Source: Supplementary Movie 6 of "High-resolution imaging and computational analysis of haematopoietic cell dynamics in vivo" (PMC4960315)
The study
The authors film haematopoietic cells by confocal microscopy in the skull (calvarium) bone marrow of living, anaesthetised mice, and use tracking software to measure the cells' positions and movements relative to vascular and endosteal (bone-lining) regions.

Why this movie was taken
It is part of setting up the labelling of marrow regions, here the vasculature. Lineage-negative (Lin-) progenitor-enriched cells from actin-GFP donor mice (green) were transplanted into a recipient expressing dsRed under a ubiquitous promoter (red, a counterlabel that backlights the marrow microenvironment). Anti-VE-cadherin antibody, injected before imaging, marks vascular endothelial cells (white). Lin- recipients were generally imaged 1 to 12 h after transfer. Single panel; the printed clock (hours:minutes:seconds) runs from 00:00:10.480 to 01:27:09.526, with frames about 10 s apart. Scale arrows 70 µm. The paper says images were corrected for lateral drift before tracking; whether this file was corrected is not stated.

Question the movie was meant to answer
Where are the transplanted green cells relative to the labelled vessels, and does their position change over time?

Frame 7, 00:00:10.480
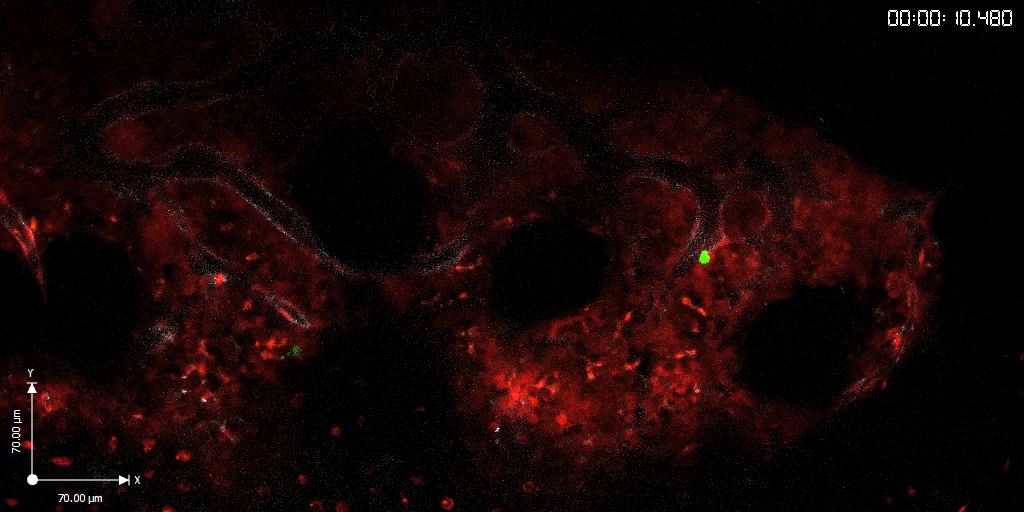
The calvarial marrow is blood-forming tissue packed between bone surfaces and threaded by thin-walled vessels. Host cells express dsRed and reveal the tissue itself, while anti-VE-cadherin outlines the endothelium as paired, faint walls around dark lumens that branch and curve through the upper part of the cavity, in places running along the edge of large rounded voids. These voids, roughly 80–100 µm across, contain almost no dsRed. In a companion movie of the same study, similar voids are rimmed by a bone-surface probe, so here they are probably bone pillars rather than vessels or fat. The scattered dsRed-positive cells in the dark region below may be osteocytes in bone.

Transplanted Lin- cells reach marrow through the blood. In other work, they are caught on sinusoidal endothelium by selectins and VCAM-1, then cross the wall and are retained by CXCL12. The experiment asks where such cells sit relative to vessels, and whether they stay there.

At the start, one bright actin-GFP donor cell, compact and roughly 8–10 µm across, lies just beside the lower wall of a VE-cadherin-lined channel, where the two walls converge and the channel seems to end, although a faint dark strip continues past the cell. Its body appears to lie on the marrow side of that wall, but one optical plane cannot settle whether it is inside, crossing or outside. A dimmer donor signal, perhaps a cell partly out of focus, lies deeper in the marrow near another short labelled vessel. Motility is still unknown.

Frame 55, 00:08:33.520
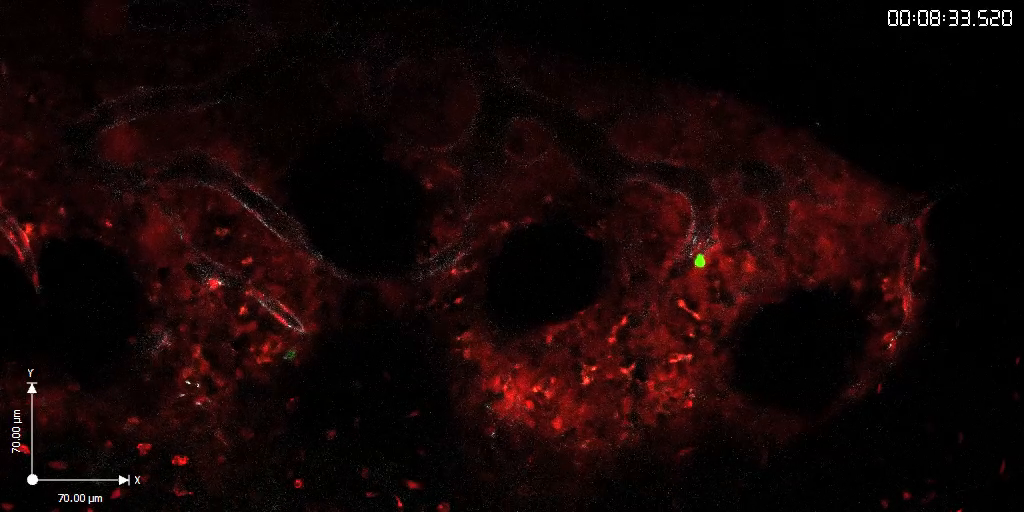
The bright donor cell stays in place beside the VE-cadherin-lined channel for over eight minutes. It shifts only about 4 µm, and neighbouring vessel walls, host cells and the dim donor signal shift by nearly the same amount in the same direction, so the tissue drifted and the cell did not visibly crawl. It also keeps its compact, slightly pear-shaped outline, with no clear leading protrusion.

A cell loose in flowing blood would probably be swept away within seconds, so this one is either firmly held on endothelium or already lodged in perivascular marrow. Integrin–VCAM-1 adhesion and CXCL12 retention are plausible causes, but neither is labelled here. Some rounded marrow regions and osteocyte-like cells change in sharpness, and the dim donor signal loses about a third of its strength, which suggests slight focal drift rather than remodelling.

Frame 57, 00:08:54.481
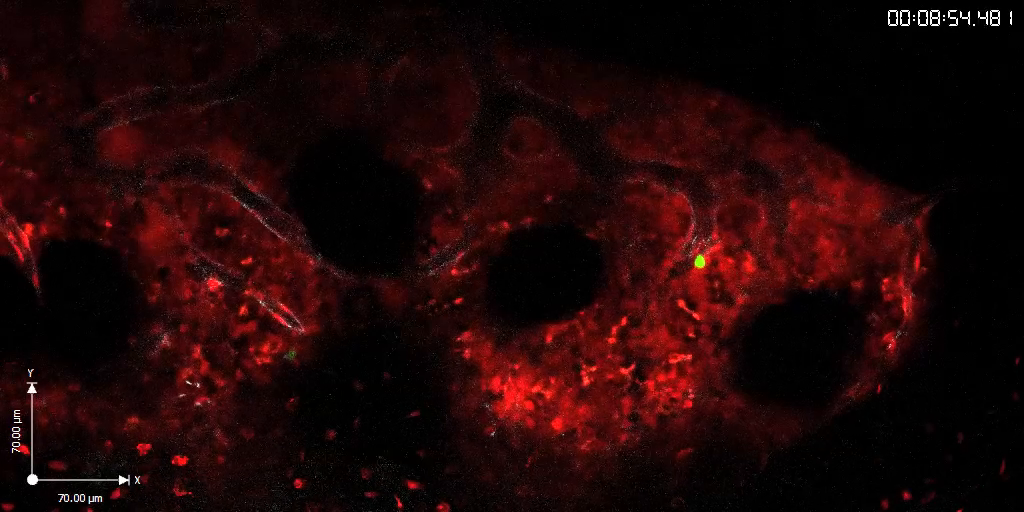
The donor cell stays lodged at the tip of the VE-cadherin-lined channel over these 21 seconds, with the same compact outline and the same spacing to both walls. So short an interval adds little about slow crawling, but it again argues against a cell rolling or being carried in blood.

The host marrow's dsRed signal rises across the tissue, mostly within the last ten seconds, while cells and vessels keep their positions. New dsRed would take hours to be made and mature, so a change in laser power or detector gain is the likeliest cause, not a host response.

The stronger signal does sharpen the anatomy. The vessel lumens stay much darker than the packed marrow around them, and the large voids stay black, so they hold little or no dsRed-bearing tissue, which fits bone without proving it. An elongated dsRed-positive host structure now stands out against the donor cell, possibly endothelial or perivascular stroma.

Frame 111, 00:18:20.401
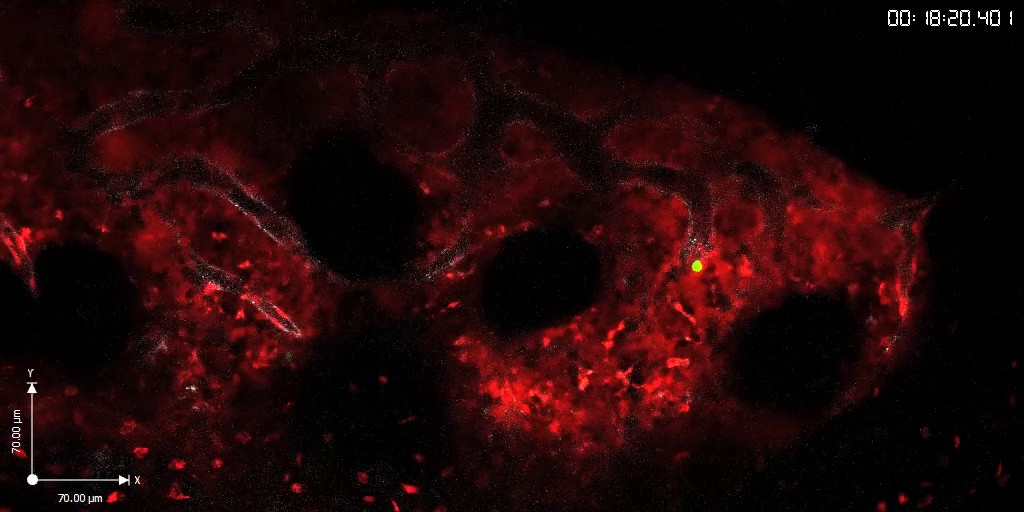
The donor cell remains anchored beside the VE-cadherin-lined channel, now for more than 18 minutes. It moves about 4 µm over these nine minutes, but the vessel walls and bone-like voids shift with it, so the tissue drifted and any crawling is too small to resolve. Its pear-shaped outline becomes rounder, without a lasting protrusion. That fits a held, non-migrating cell, though slightly changing focus could also round its profile.

The channel beside it now shows both endothelial walls more fully, and a faint speckled strand seems to continue past the cell into deeper marrow. The vessel may therefore narrow, branch or simply tilt out of the plane here rather than end; this plane cannot tell which.

The dim donor signal fades by more than half and is only just traceable, most simply because it is leaving focus; death or departure is not shown. Nearby branched dsRed-positive host cells, perhaps stroma or macrophages, also stay in place.

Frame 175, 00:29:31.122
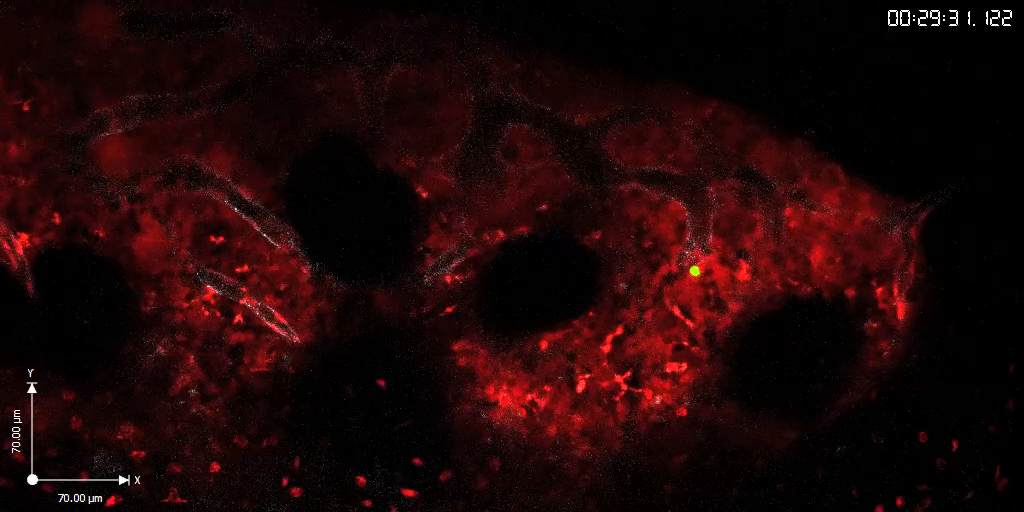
The donor cell is still held beside the VE-cadherin-lined channel after nearly half an hour. It shifts about 4 µm in this interval, but the vessel walls and branched host cells shift almost equally, leaving about 1 µm of relative movement, too little to call migration.

Its outline is less static than its position: it draws to a blunt point toward the channel, becomes slightly lobed, then rounds up again. This could be cortical actin working in a tethered cell, since haematopoietic progenitors can change shape without crawling, but at this size a small focus change could do the same. No protrusion persists and the cell does not visibly cross the wall.

The endothelium of the neighbouring branch now shows more clearly, while some bone-region cells appear and others fade. A slightly different depth is being sampled, rather than vessels growing. Antibody staining of these walls implies that injected antibody reached them from the blood, but does not show current flow. The dim donor signal weakens further, to barely above background, as expected if it is still slipping out of focus.

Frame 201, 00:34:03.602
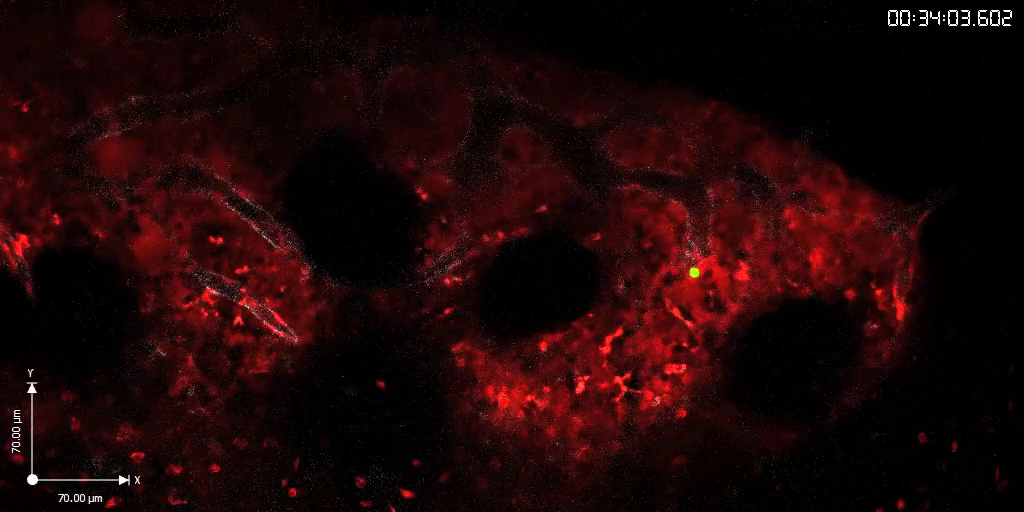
The donor cell remains held beside the VE-cadherin-lined channel, now for 34 minutes, and does not detectably migrate in these four and a half minutes. It ends only about 1–2 µm from where it began, close to the limit of what can be separated from the small shifts of the tissue around it. In other work, T cells in healthy calvarial marrow averaged about 5 µm per minute (PMC6423744), so that kind of movement would be obvious here. Transplanted progenitors do not all behave alike: some hours after transfer, stem-cell-enriched cells are rounded and move little, while more mature progenitors stay elongated and motile (PMC4649139). The stillness here resembles the first kind, but cannot identify the cell.

The cell also stays compact and nearly round, so the earlier lobing does not continue. That weakens the idea of sustained shape-probing, although this very bright actin-GFP signal could hide fine surface activity.

The branched host cells keep their arms and positions. Some vessel walls and osteocyte-like cells fade while others sharpen, consistent with continued slight focal drift. Whether the donor cell sits inside or outside the endothelium remains unresolved.

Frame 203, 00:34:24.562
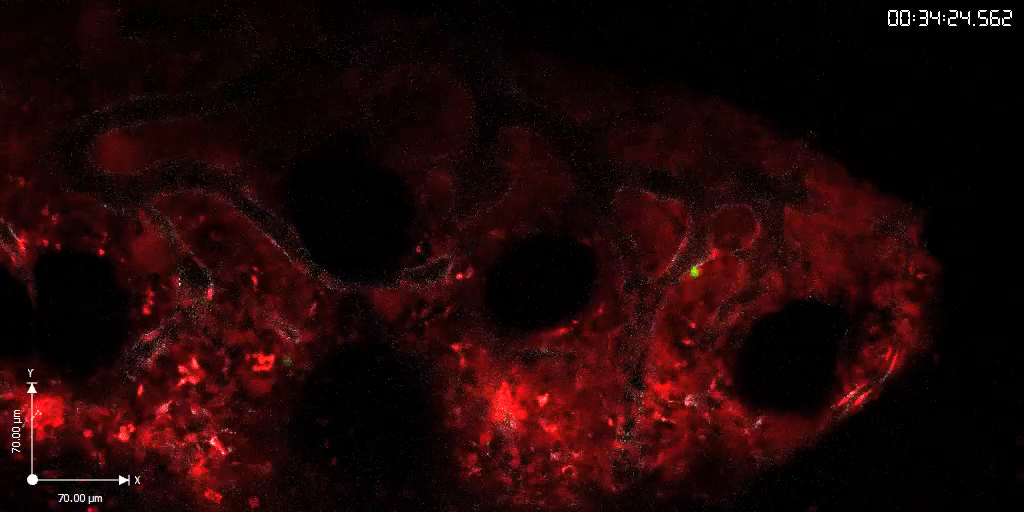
The tissue is not remodelling here: within 20 seconds the focal plane steps to another depth of the same marrow. Whole vessels and stromal cells are replaced too quickly for growth or migration, and packed marrow now fills areas that held only scattered osteocyte-like cells. The new plane is probably deeper beneath bone, though the direction is not recorded.

This depth shows that the vessel does not end at the donor cell. The VE-cadherin-lined channel slants past it, with a lumen still about 14 µm wide, roughly twice the cell's width, and joins a wider vessel some 30–40 µm farther into the marrow. The cell keeps its lateral position against the lower endothelial wall, with its centre a few micrometres beyond that wall on the marrow side. It is therefore probably perivascular rather than plugged in a lumen, although one optical section cannot exclude a cell embedded in or crossing the wall.

Its smaller, dimmer, slightly ragged profile is best explained by optical sectioning near its edge, not by shrinkage or death. A faint donor signal also reappears deeper in the marrow, supporting the idea that the earlier dim cell had simply left focus.

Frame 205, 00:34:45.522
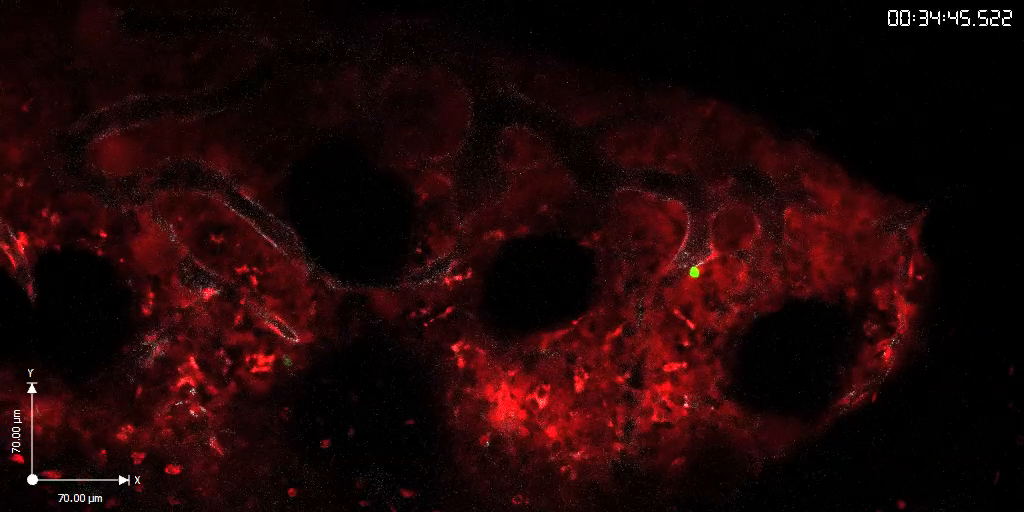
The focal plane moves back within about ten seconds, but only part of the way. The marrow settles between the deep level and the level seen just before the step, and structures last clear in the opening minutes, including the sharp endothelial wall beside the donor cell, are in view again. The donor cell recovers its bright, compact, roughly 7–8 µm profile at the same lateral position. That quick recovery supports the view that its dim, ragged appearance was a section through its edge, and weakens shrinkage or death as explanations.

Around it, the wider vessel fades while the endothelial walls again converge beside the cell, and scattered osteocyte-like cells replace packed marrow in the lower region. The channel's apparent end therefore marks where the vessel tilts out of the plane, not a true narrowing. The cell's bulk lies nearer this level than the deep one, and here too the labelled wall runs along its vessel-facing edge with the dark lumen beyond. That fits a cell held against the outer side of the wall, although optical blur leaves its exact side unproven.

The dim donor signal persists near the short labelled vessel, so a second donor cell there becomes more plausible.

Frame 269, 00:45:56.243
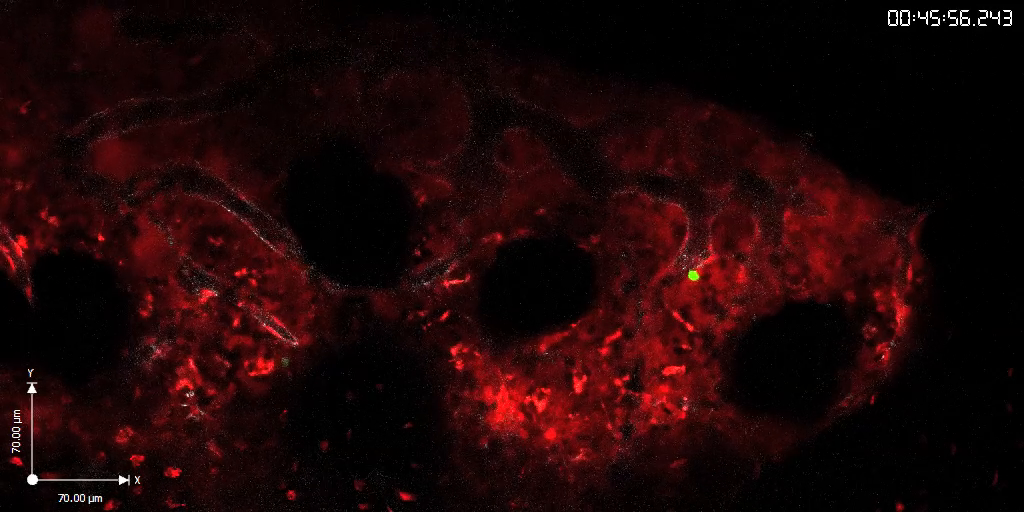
The donor cell remains held beside the VE-cadherin-lined channel, where its walls converge in this plane, now for almost 46 minutes. It shifts about 2 µm over these 11 minutes, but the short labelled vessel and its stromal neighbours shift about as much, so no crawling can be resolved. It stays compact and bright, without a lasting protrusion, which favours stable retention over a brief pause before migration.

The dim donor signal also stays beside the tip of the short labelled vessel, losing a little under half of its strength gradually over the interval. That persistence strengthens the case for a second, stationary donor cell near a vessel, mostly out of focus; the slow fading runs alongside a steady focal creep visible elsewhere and is not evidence of departure.

The branched dsRed-positive host cells hold their shapes. Bright anti-VE-cadherin clumps persist among some of them without forming a clear wall. These may be small vessels cut obliquely or, more speculatively, antibody taken up by macrophages.

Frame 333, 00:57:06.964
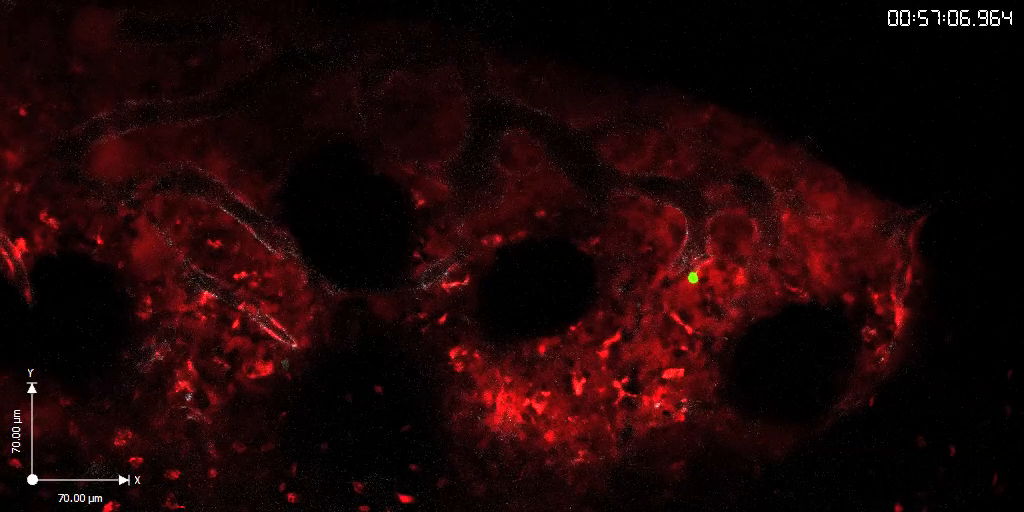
The donor cell remains held beside the VE-cadherin-lined channel, now for 57 minutes. It moves only about 1–2 µm over these 11 minutes, matched by the tip of the short labelled vessel, so the tissue drifted and no crawling is resolved. The cell stays round, so the earlier lobing has not returned. VE-cadherin speckle persists between the converging walls directly beside it, and the elongated dsRed-positive host structure still runs along one wall to its edge. This lasting closeness makes endothelial or stromal adhesion plausible, but contact cannot be proved at this resolution.

The second donor signal remains faintly detectable near the short vessel, supporting a stationary cell mostly out of focus.

In deeper marrow, a branched host cell shows its arms more clearly around a small dark gap, with its body in place. It could be a perivascular stromal cell or macrophage. The same arms were sharp before the focal step, so refocusing explains the change better than growing arms.

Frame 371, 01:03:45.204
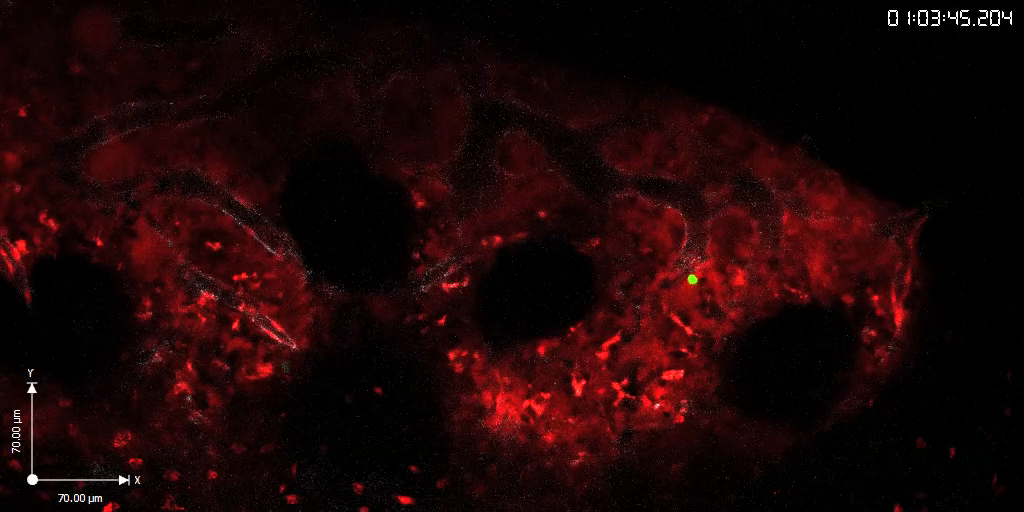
The donor cell remains held beside the VE-cadherin-lined channel, now for almost 64 minutes. Its 1–2 µm displacement is nearly matched by the tip of the short labelled vessel, so tissue drift explains most of it and no crawling is resolved. The cell stays round, and its slightly smaller profile by the end fits a small focus change better than real shrinkage. Quiet retention by adhesion remains the best guess. Trapping in the vessel is less likely, because the lumen seen at the deeper level was about twice the cell's width, but being wedged among marrow cells would look the same.

The VE-cadherin speckle just above the cell fills the space between the converging walls rather than forming two clean lines. That probably means the endothelium is cut obliquely there, which supports the vessel tilting out of the plane.

The branched host cells keep their arms and positions, as expected of resident stroma or macrophages, and the second donor signal stays faint beside the short vessel.

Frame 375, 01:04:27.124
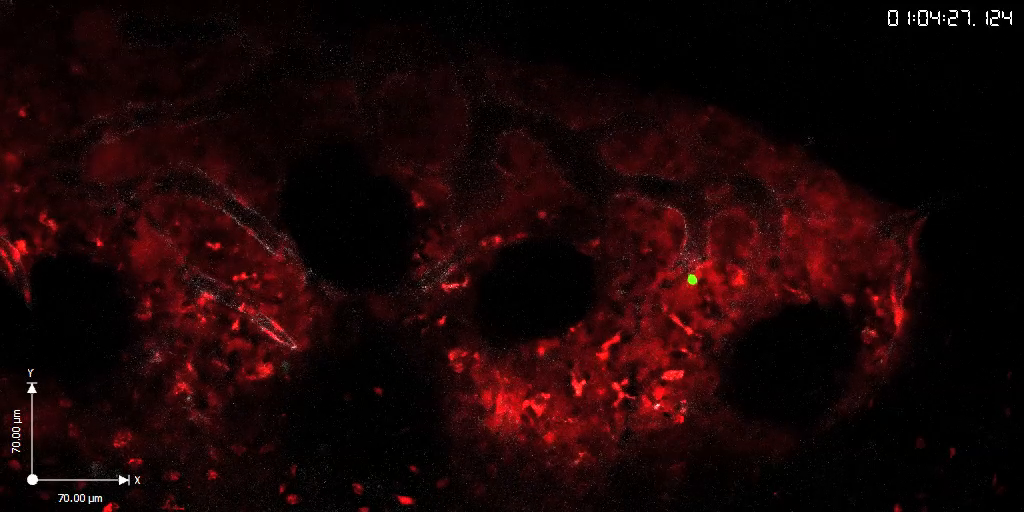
The marrow does not visibly change over these 42 seconds. The donor cell stays compact beside the VE-cadherin-lined channel, keeping its spacing to the converging walls, the elongated host structure along one wall and the branched host cells deeper in the marrow. Slight variations in its outline are no larger than the flicker from one scan to the next. So short an interval cannot exclude very slow crawling, but it shows no sudden release into blood and no rapid step across the wall, in keeping with the quiet retention seen for the past hour.

The faint speckle in the anti-VE-cadherin channel is also unchanged. It is rare in the bone-like voids and several times commoner over the vessel lumens, so it is not purely detector noise; out-of-focus endothelium or antibody still in the blood could add to it. The speckle just above the cell is denser and stays in place, so it still probably reports an obliquely cut vessel wall.

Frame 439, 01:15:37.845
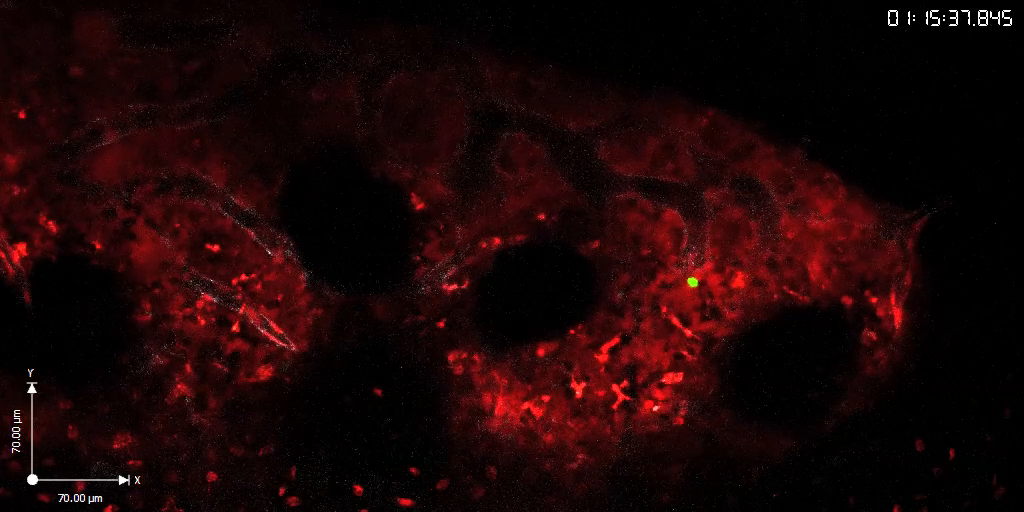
The donor cell remains held beside the VE-cadherin-lined channel, now for more than 75 minutes. It shifts about 2 µm over these 11 minutes, and the branched host cells and the tip of the short labelled vessel shift roughly 1.5 µm in nearly the same direction. The remainder is too close to the measurement limit to call crawling. The cell stays compact; its slightly flattened, uneven edge at the end is no larger than scan-to-scan variation, so it is not evidence of renewed shape-probing.

The dark lumen leading to the cell is somewhat clearer by the end, and dsRed-positive marrow now separates the cell from the endothelial speckle above it. This supports a vessel tilting out of the plane and a cell lying in marrow next to it, not inside it. Sustained adhesion remains the best guess.

The second donor signal has faded almost to background. One VE-cadherin clump among the branched host cells stays as bright as before, while another nearby weakens. Slight focal drift could explain this, because different depths would lose different structures, so departure of the donor cell is not shown.

